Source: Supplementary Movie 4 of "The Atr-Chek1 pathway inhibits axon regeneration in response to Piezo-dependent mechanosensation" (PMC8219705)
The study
The authors cut sensory axons in Drosophila larvae with a two-photon laser and test how the Atr-Chek1 checkpoint pathway, known from the DNA-damage response, bears on axon regrowth and on behaviour after injury.

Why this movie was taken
It belongs to a gentle-touch assay. Class III da neurons sense gentle touch, and their axons enter the ventral nerve cord in segment order. The larva is a mus101[A] mutant (mus101 is the fly TopBP1, part of the Atr-associated complex). Its class III axon bundles for thoracic segments T1 and T2 were lesioned in the nerve cord at 72 h after egg laying; it is filmed 48 h after injury. T3 and abdominal segment A1 are uninjured. An eyelash is used to touch the larva. Printed labels name the segments touched (T1T2, then T3A1) and the authors' score: 0 no response, 1 stop, 2 recoil or turn, 3 one step back, 4 two or more steps back. The view is of the whole larva, with no fluorescent marker visible. Frame interval and scale are not stated.

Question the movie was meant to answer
How does this larva respond to touch on the injured segments and on the uninjured segments 48 h after injury?

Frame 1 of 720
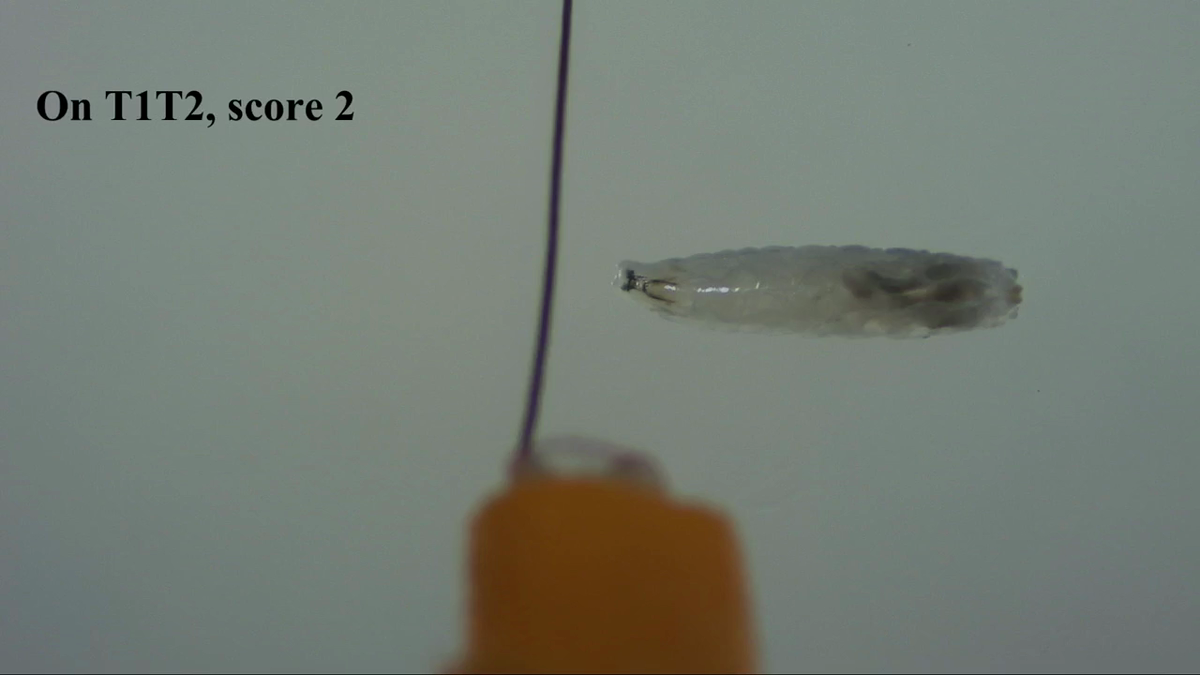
A late third-instar larva, about 120 h after egg laying, is about to have its gentle-touch reflex tested. Under its cuticle, class III da neurons spread dendrites over the epidermis of each segment. In other work, light touch opens mechanosensitive channels such as NompC in these dendrites; the axons carry the spikes into the ventral nerve cord, where interneurons can halt forward crawling and recruit head-turning or backward-stepping motor programmes.

Here the T1 and T2 axon bundles were cut inside the cord 48 h earlier, so their skin endings may still detect touch while their central relay was broken. T3 and A1 serve as the animal's own uninjured comparison. Because mus101 encodes the fly TopBP1, the mutant tests whether weakening the Atr pathway changes recovery. Behaviour alone cannot show regrowth: spared axons, chordotonal organs or neighbouring segments could also contribute.

At this moment the larva is unstimulated. The eyelash stands just ahead of the head without contacting it, and the body is extended, with the dark mouth hooks and head skeleton at the tapered anterior end. One frame cannot tell whether it is crawling. The printed score of 2, a recoil or turn, is the authors' rating for the T1T2 touch, not yet a visible response.

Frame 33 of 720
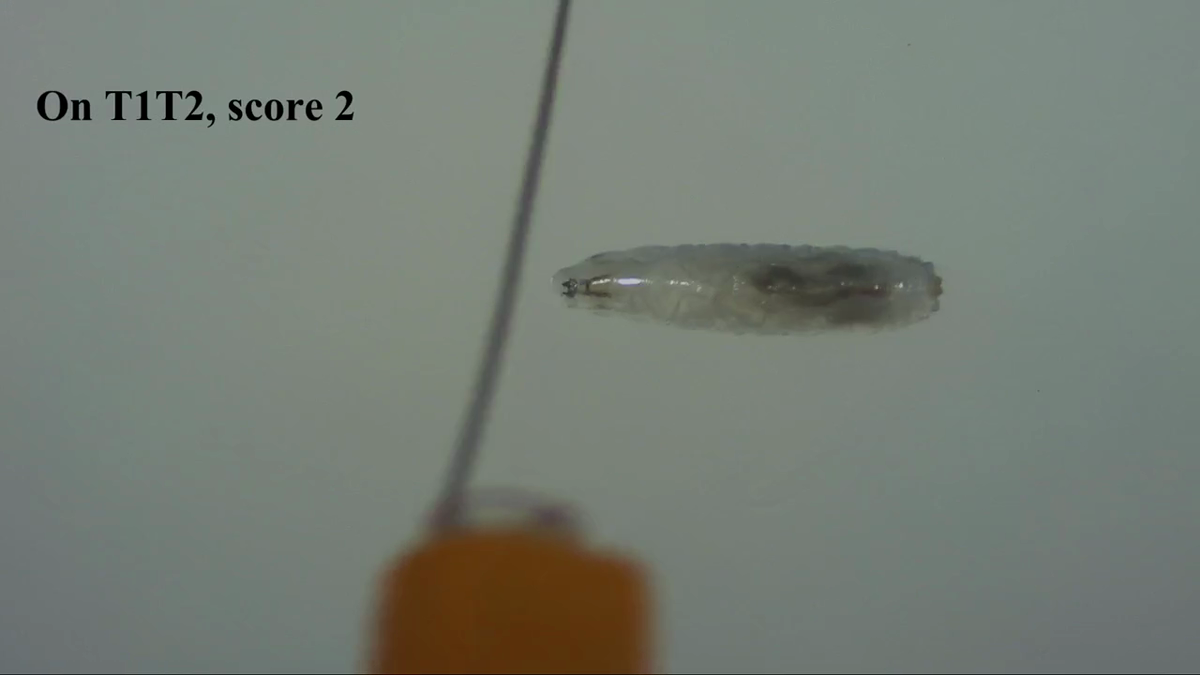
The larva is crawling forward, so its motor rhythm is working before the thoracic test. Head and tail both advance toward the eyelash, by roughly one-sixth to one-fifth of a body length. The head skeleton is first drawn back into a blunt anterior end, then pushed out again as the front reaches forward. The tail makes its largest advance late and the body ends slightly shorter, as expected when a new stride begins at the rear. In other work, segmental motor neurons drive such strides by contracting body-wall muscles in a wave from tail to head.

The eyelash comes very close to the mouth hooks near the end, but contact is unclear, and the hair then swings away and defocuses, probably lifted for positioning. The head neither recoils nor turns. Since T1T2 has not clearly been touched, this is baseline crawling, not evidence of lost sensation, and the scored turn or recoil has yet to appear.

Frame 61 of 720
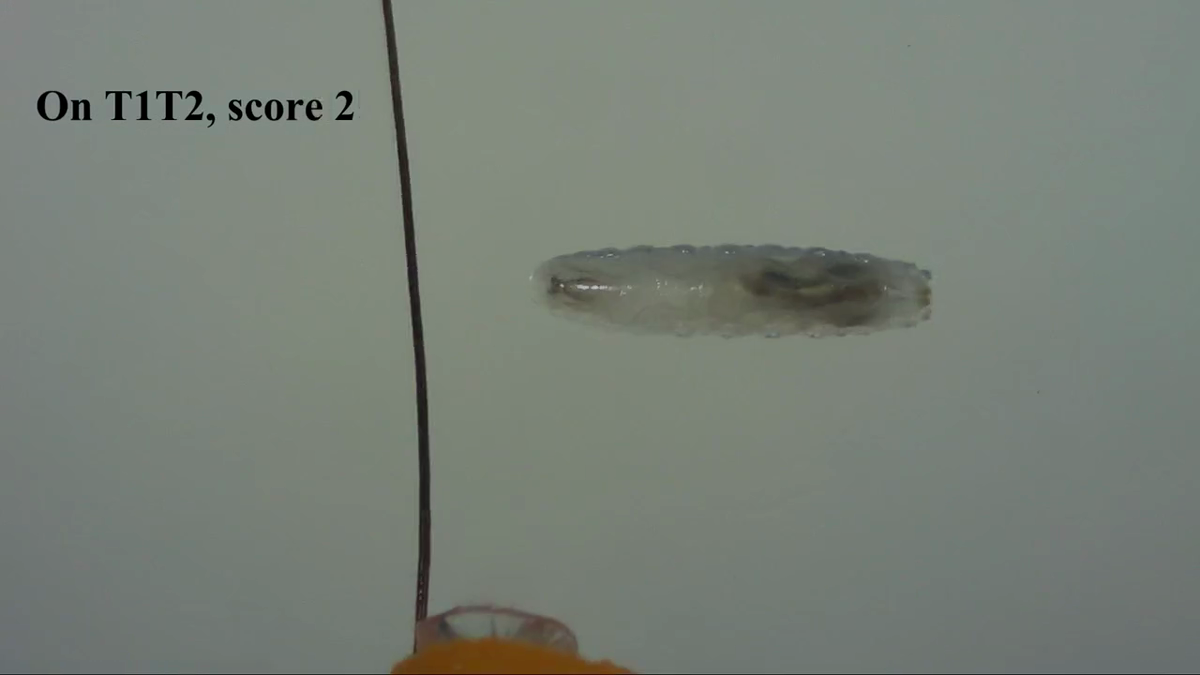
The larva has almost stopped travelling, although nothing is touching it. Over this interval its front gains only about one-twentieth of a body length and its tail less, so the full strides seen earlier have given way to small movements at the head. The mouth hooks first push to the very tip and stay there, then draw back behind a clear rim of head tissue while that rim edges forward. Pharyngeal and head muscles are probably moving the head skeleton without a full body wave, perhaps as probing or as preparation for another stride.

The eyelash stays well ahead of the head throughout, so a touch response is unlikely. The pause may be spontaneous, though a lingering effect of the earlier close approach cannot be excluded. It matters for scoring because stopping is itself rated 1, and pauses like this can mimic sensation. Neither recoil nor turning appears, so the injured T1T2 pathway remains untested.

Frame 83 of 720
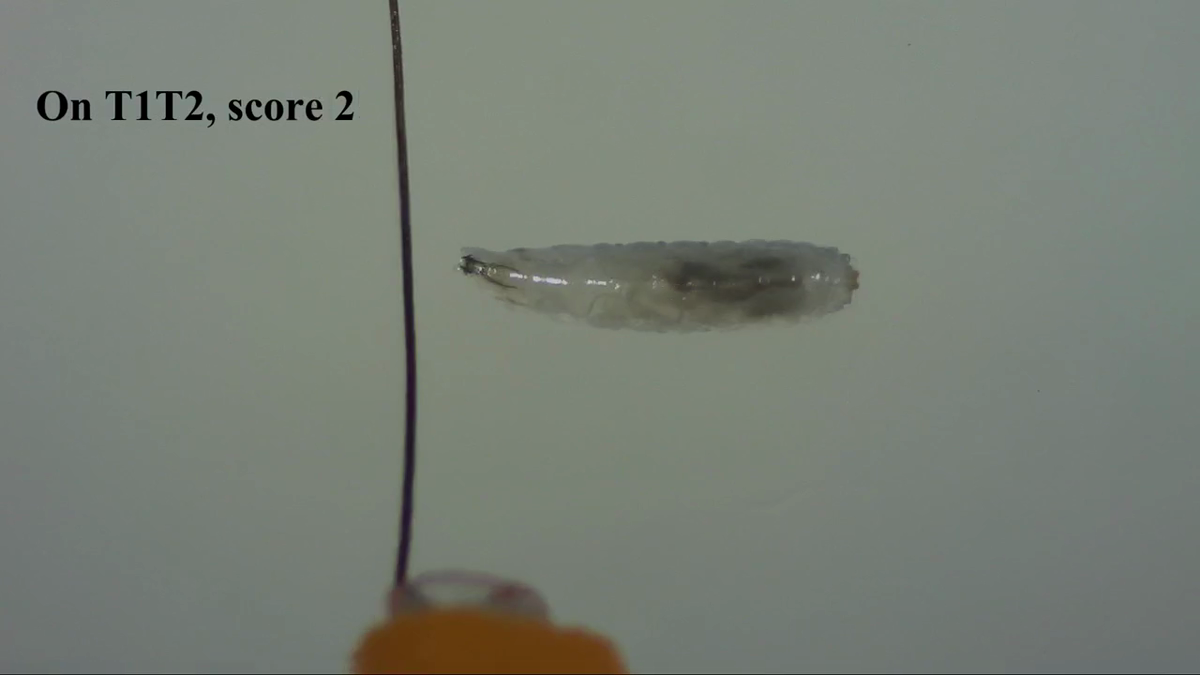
The larva resumes forward crawling, so its pause at the last note was short and reversible, and its motor system restarted with no visible touch. The thorax and head stretch forward first, lengthening the body by under a tenth. The tail then gathers speed and keeps advancing without a real stop, while the head gains little until a last reach at the end. Overall the animal gains about one-fifth of a body length. The front's reach overlaps the start of the tail's advance, as expected if body-wall contraction waves have resumed and the end of one stride runs into the beginning of the next. This supports the earlier guess that the head movements preceded another stride.

At the end, the mouth hooks reach the tip and the head bends slightly to one side. That could be mistaken for the scored turn, but the eyelash still stands clear of the head, so a spontaneous exploratory sweep is more likely. Airflow or substrate vibration cannot be excluded. The injured T1T2 pathway still has not been visibly tested.

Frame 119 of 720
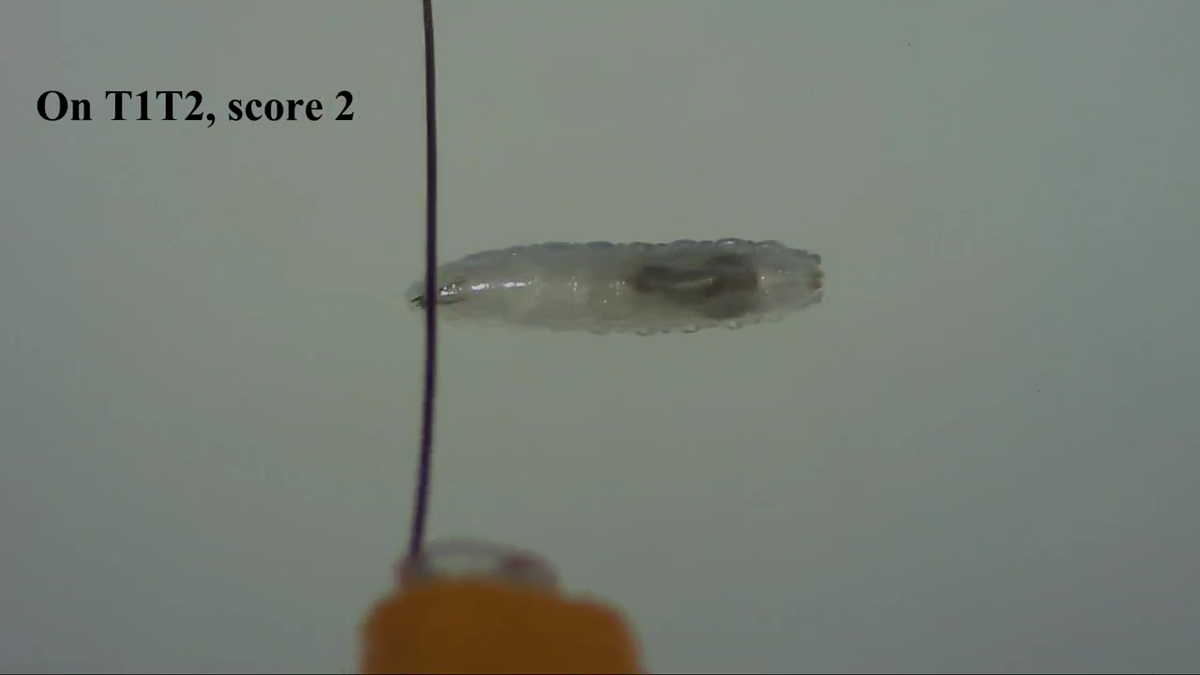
The larva draws its head in, pauses, then drives forward until its front end lies at the eyelash, so this is the first plausible contact. The front first retreats by about one-twentieth of a body length, the mouth hooks withdraw and the sideways head bend disappears. The eyelash edges closer meanwhile but leaves a clear gap, so this small retraction is not the scored recoil; it probably resets the head for another stride.

The dark gut shifts rearward during the retraction, then slides forward before the head extends, fitting other work in which the viscera move ahead of the body-wall wave. The head next lunges about one-sixth of a body length, with the tail following less far.

The hair now crosses just behind the mouth hooks, over the head or front of T1; whether it presses on the cuticle is unclear. The slight head bend to the opposite side is too small, and too much part of the lunge, to count as a turn. No clear touch response has appeared yet.

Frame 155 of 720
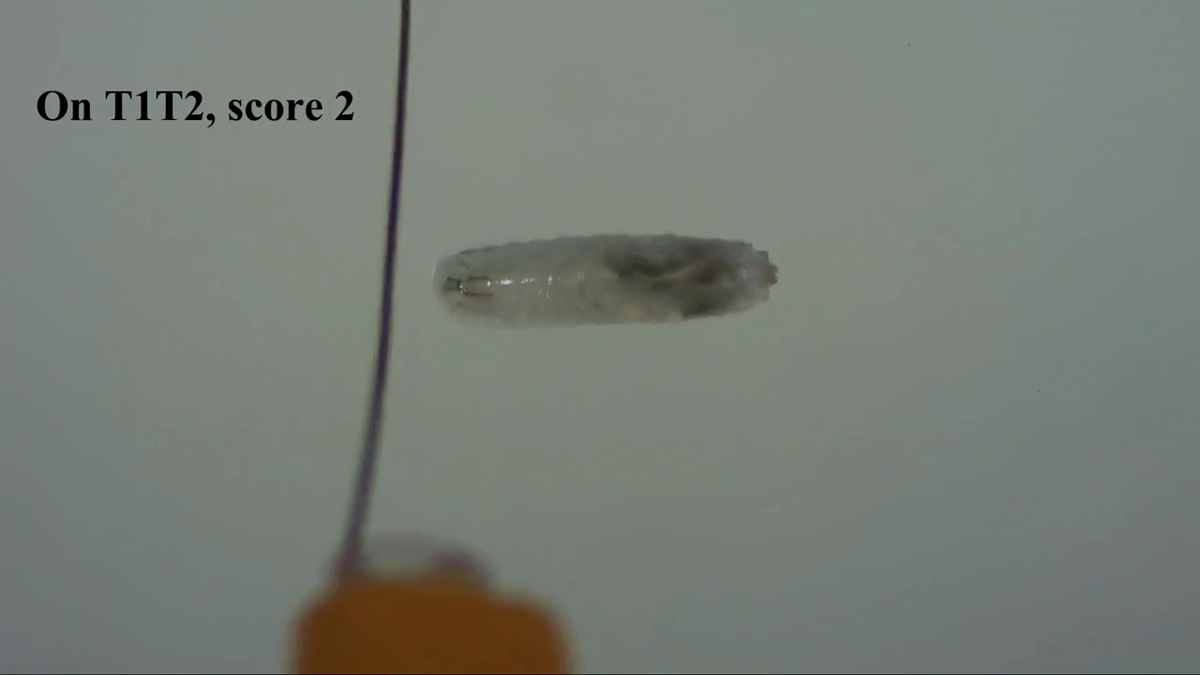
The larva now withdraws its front end from the eyelash, the first movement that fits the scored recoil. It first completes its stride, the tail advancing about one-seventh of a body length and the mouth hooks reaching past the hair. Travel then stops and the hooks draw back inside the head while the sharpened hair lies across the head or front of T1, suggesting it has been lowered onto the cuticle.

The front next pulls back by about one-eighth of a body length, clearing the nearly stationary hair before it is lifted, while the tail barely moves. Anterior body-wall muscles are therefore probably shortening on both sides without a full backward wave, which separates recoil from a backward step.

The size and timing favour touch over the smaller resetting retraction seen earlier, though that is not excluded. Some sensory drive probably reaches the motor circuits, but regrown T1T2 axons, spared axons, chordotonal organs or uninjured head receptors could supply it.

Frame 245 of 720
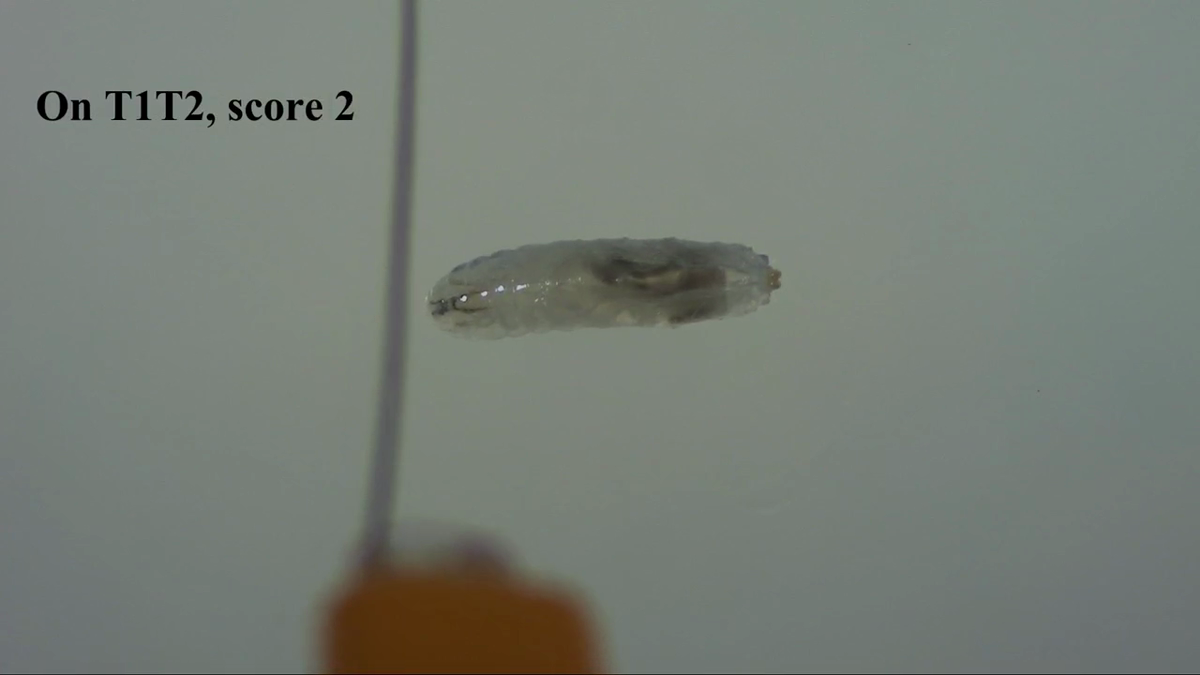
The larva holds its place after the withdrawal and bends its head slightly to one side, so forward crawling stays suppressed even with the eyelash lifted clear. The tail stays put and the front recovers less than one-fiftieth of a body length, so no stride runs in either direction. That absence of a backward step fits a score of 2 rather than 3 or 4.

The bend builds over roughly the first half of the interval while the mouth hooks re-extend to the tip, then both are held. Anterior muscles are probably contracting more on one side, after the more symmetrical shortening of the recoil. In other work, larvae often pause and sweep the head after touch before choosing a new heading.

This stop outlasts the earlier untouched pause, modestly strengthening the case for a touch response. The bend is shallow, however, and could be spontaneous exploration, and it does not reveal which sensory axons carried the signal.

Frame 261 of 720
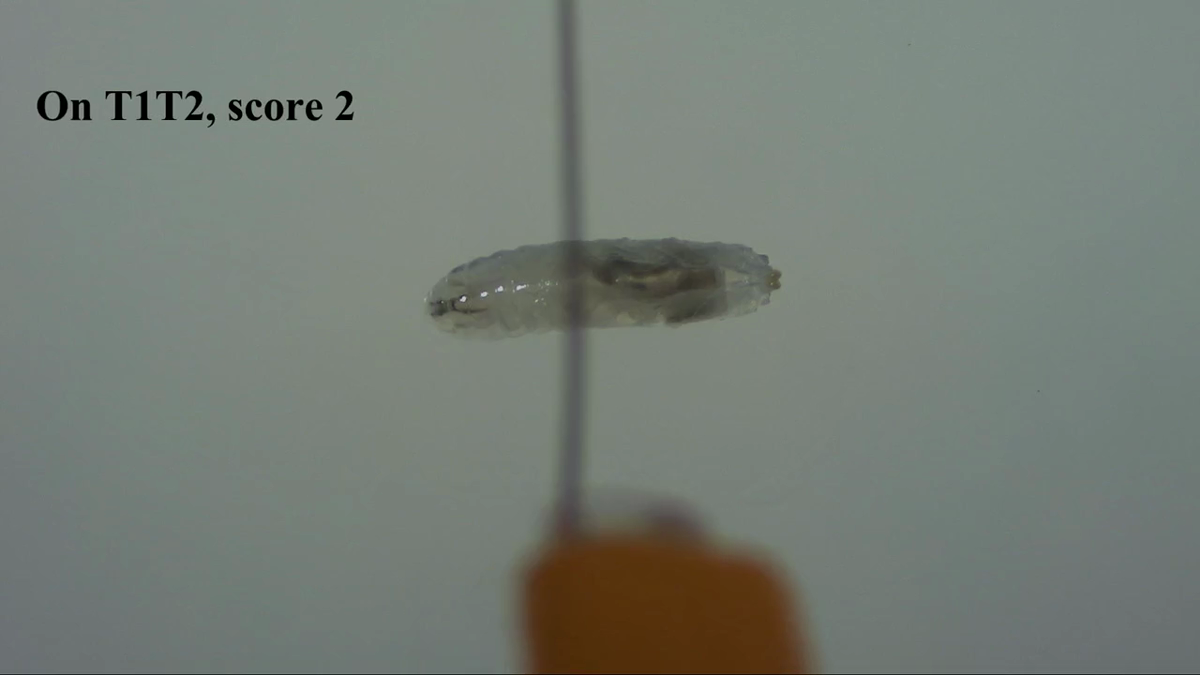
The larva stays paused, with its shallow head bend and extended mouth hooks held and its tail in place. No wave of body-wall contraction starts in either direction, so crawling remains suppressed or simply has not restarted. Steady muscle tone is probably holding this posture.

The eyelash passes over the mouth hooks, lingers there, then moves back across the body to roughly the anterior abdomen, yet the larva neither withdraws, turns nor steps back. This is not good evidence of lost sensation: the cuticle shows no dent or displacement and the hair looks blurred over the abdomen, so it is probably held above the animal while being repositioned. If it did brush the head, the force may have been below threshold, or the circuits may have been briefly less responsive after the earlier touch.

The hair is still sweeping fast toward the tail when the interval ends, so its place over the abdomen is a point in passing and not a test of any segment. No T3A1 response can be judged here.

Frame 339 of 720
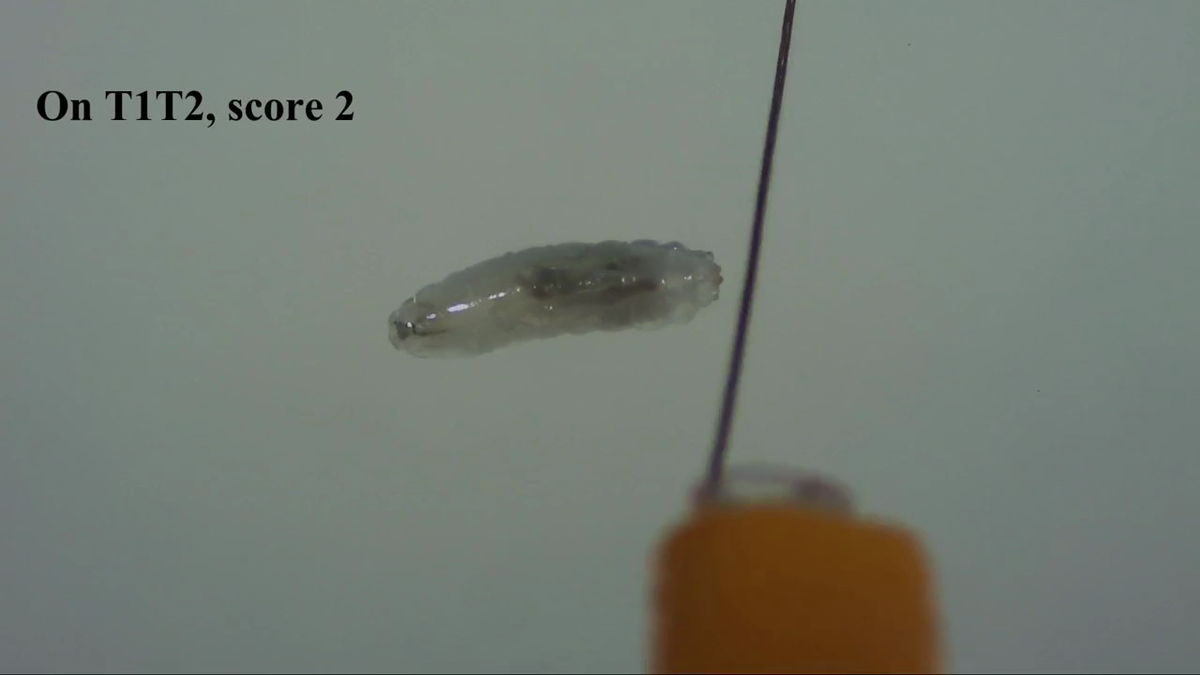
The larva breaks its pause and moves forward just after the eyelash reaches its tail, most likely an escape step evoked by posterior touch. While the hair travels to the rear, the held posture persists. The hair then sharpens, closes on the posterior spiracles and crosses the tail tip, still without visible movement. Only afterward does the tail advance by about one-sixth of a body length and the head by about one-ninth, shortening the body slightly. The gut also shifts forward and the body axis tilts.

The larger tail advance fits a contraction wave starting at the rear. In other work, posterior touch promotes forward crawling, whereas anterior touch favours stopping or retreat. Passive pushing by the hair could add to the movement, and a spontaneous restart is possible.

The hair was probably brought to the tail to restart crawling. The tail lies outside the lesioned segments, so this response says nothing about T1T2 recovery.

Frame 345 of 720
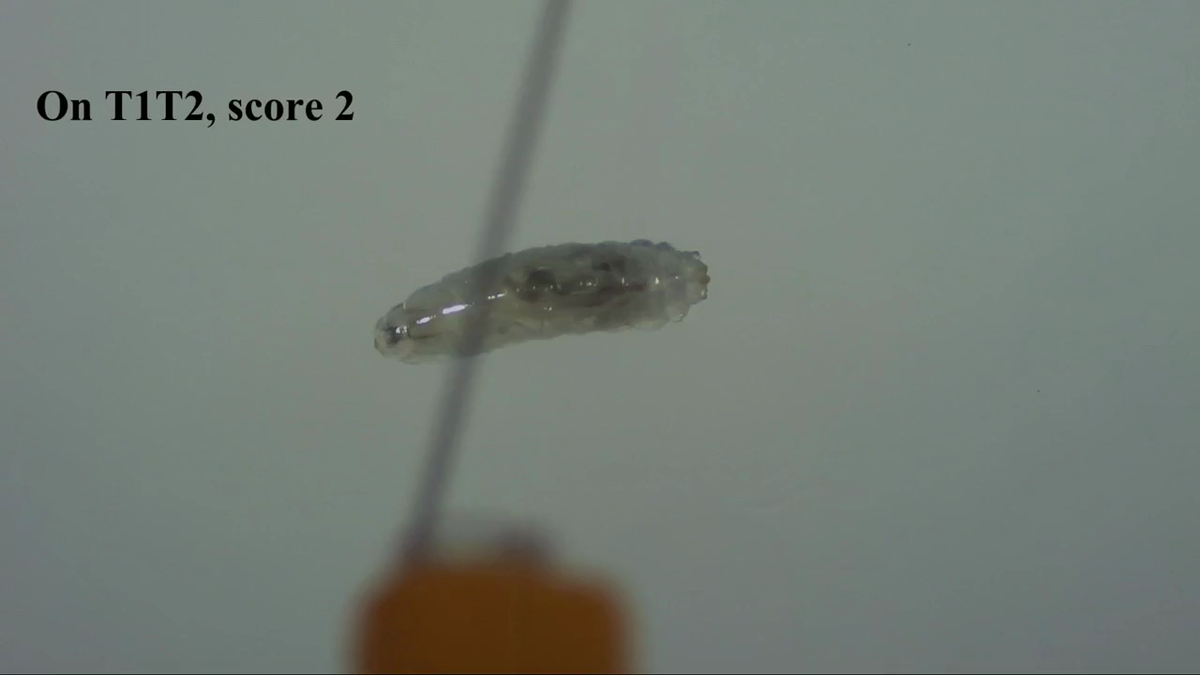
The larva finishes a small forward shift and then all but stops, so the posterior touch seems to have released one short bout of movement rather than sustained crawling. Head and tail each advance by only about one-twenty-fifth of a body length, mostly at the very start, while body length hardly changes. In other work, head, tail and gut move forward together early in a stride, before the contraction wave runs along the body wall. The gut moves forward here too, but no wave is clear, so this may be that early phase or simply settling after the previous step.

The eyelash meanwhile sweeps forward from the tail to about the thorax–abdomen boundary, and the larva does not recoil, turn or step back. The hair is strongly defocused and the cuticle undented, so it is probably above the skin. This is not a T3A1 test, and lack of response cannot be scored 0.

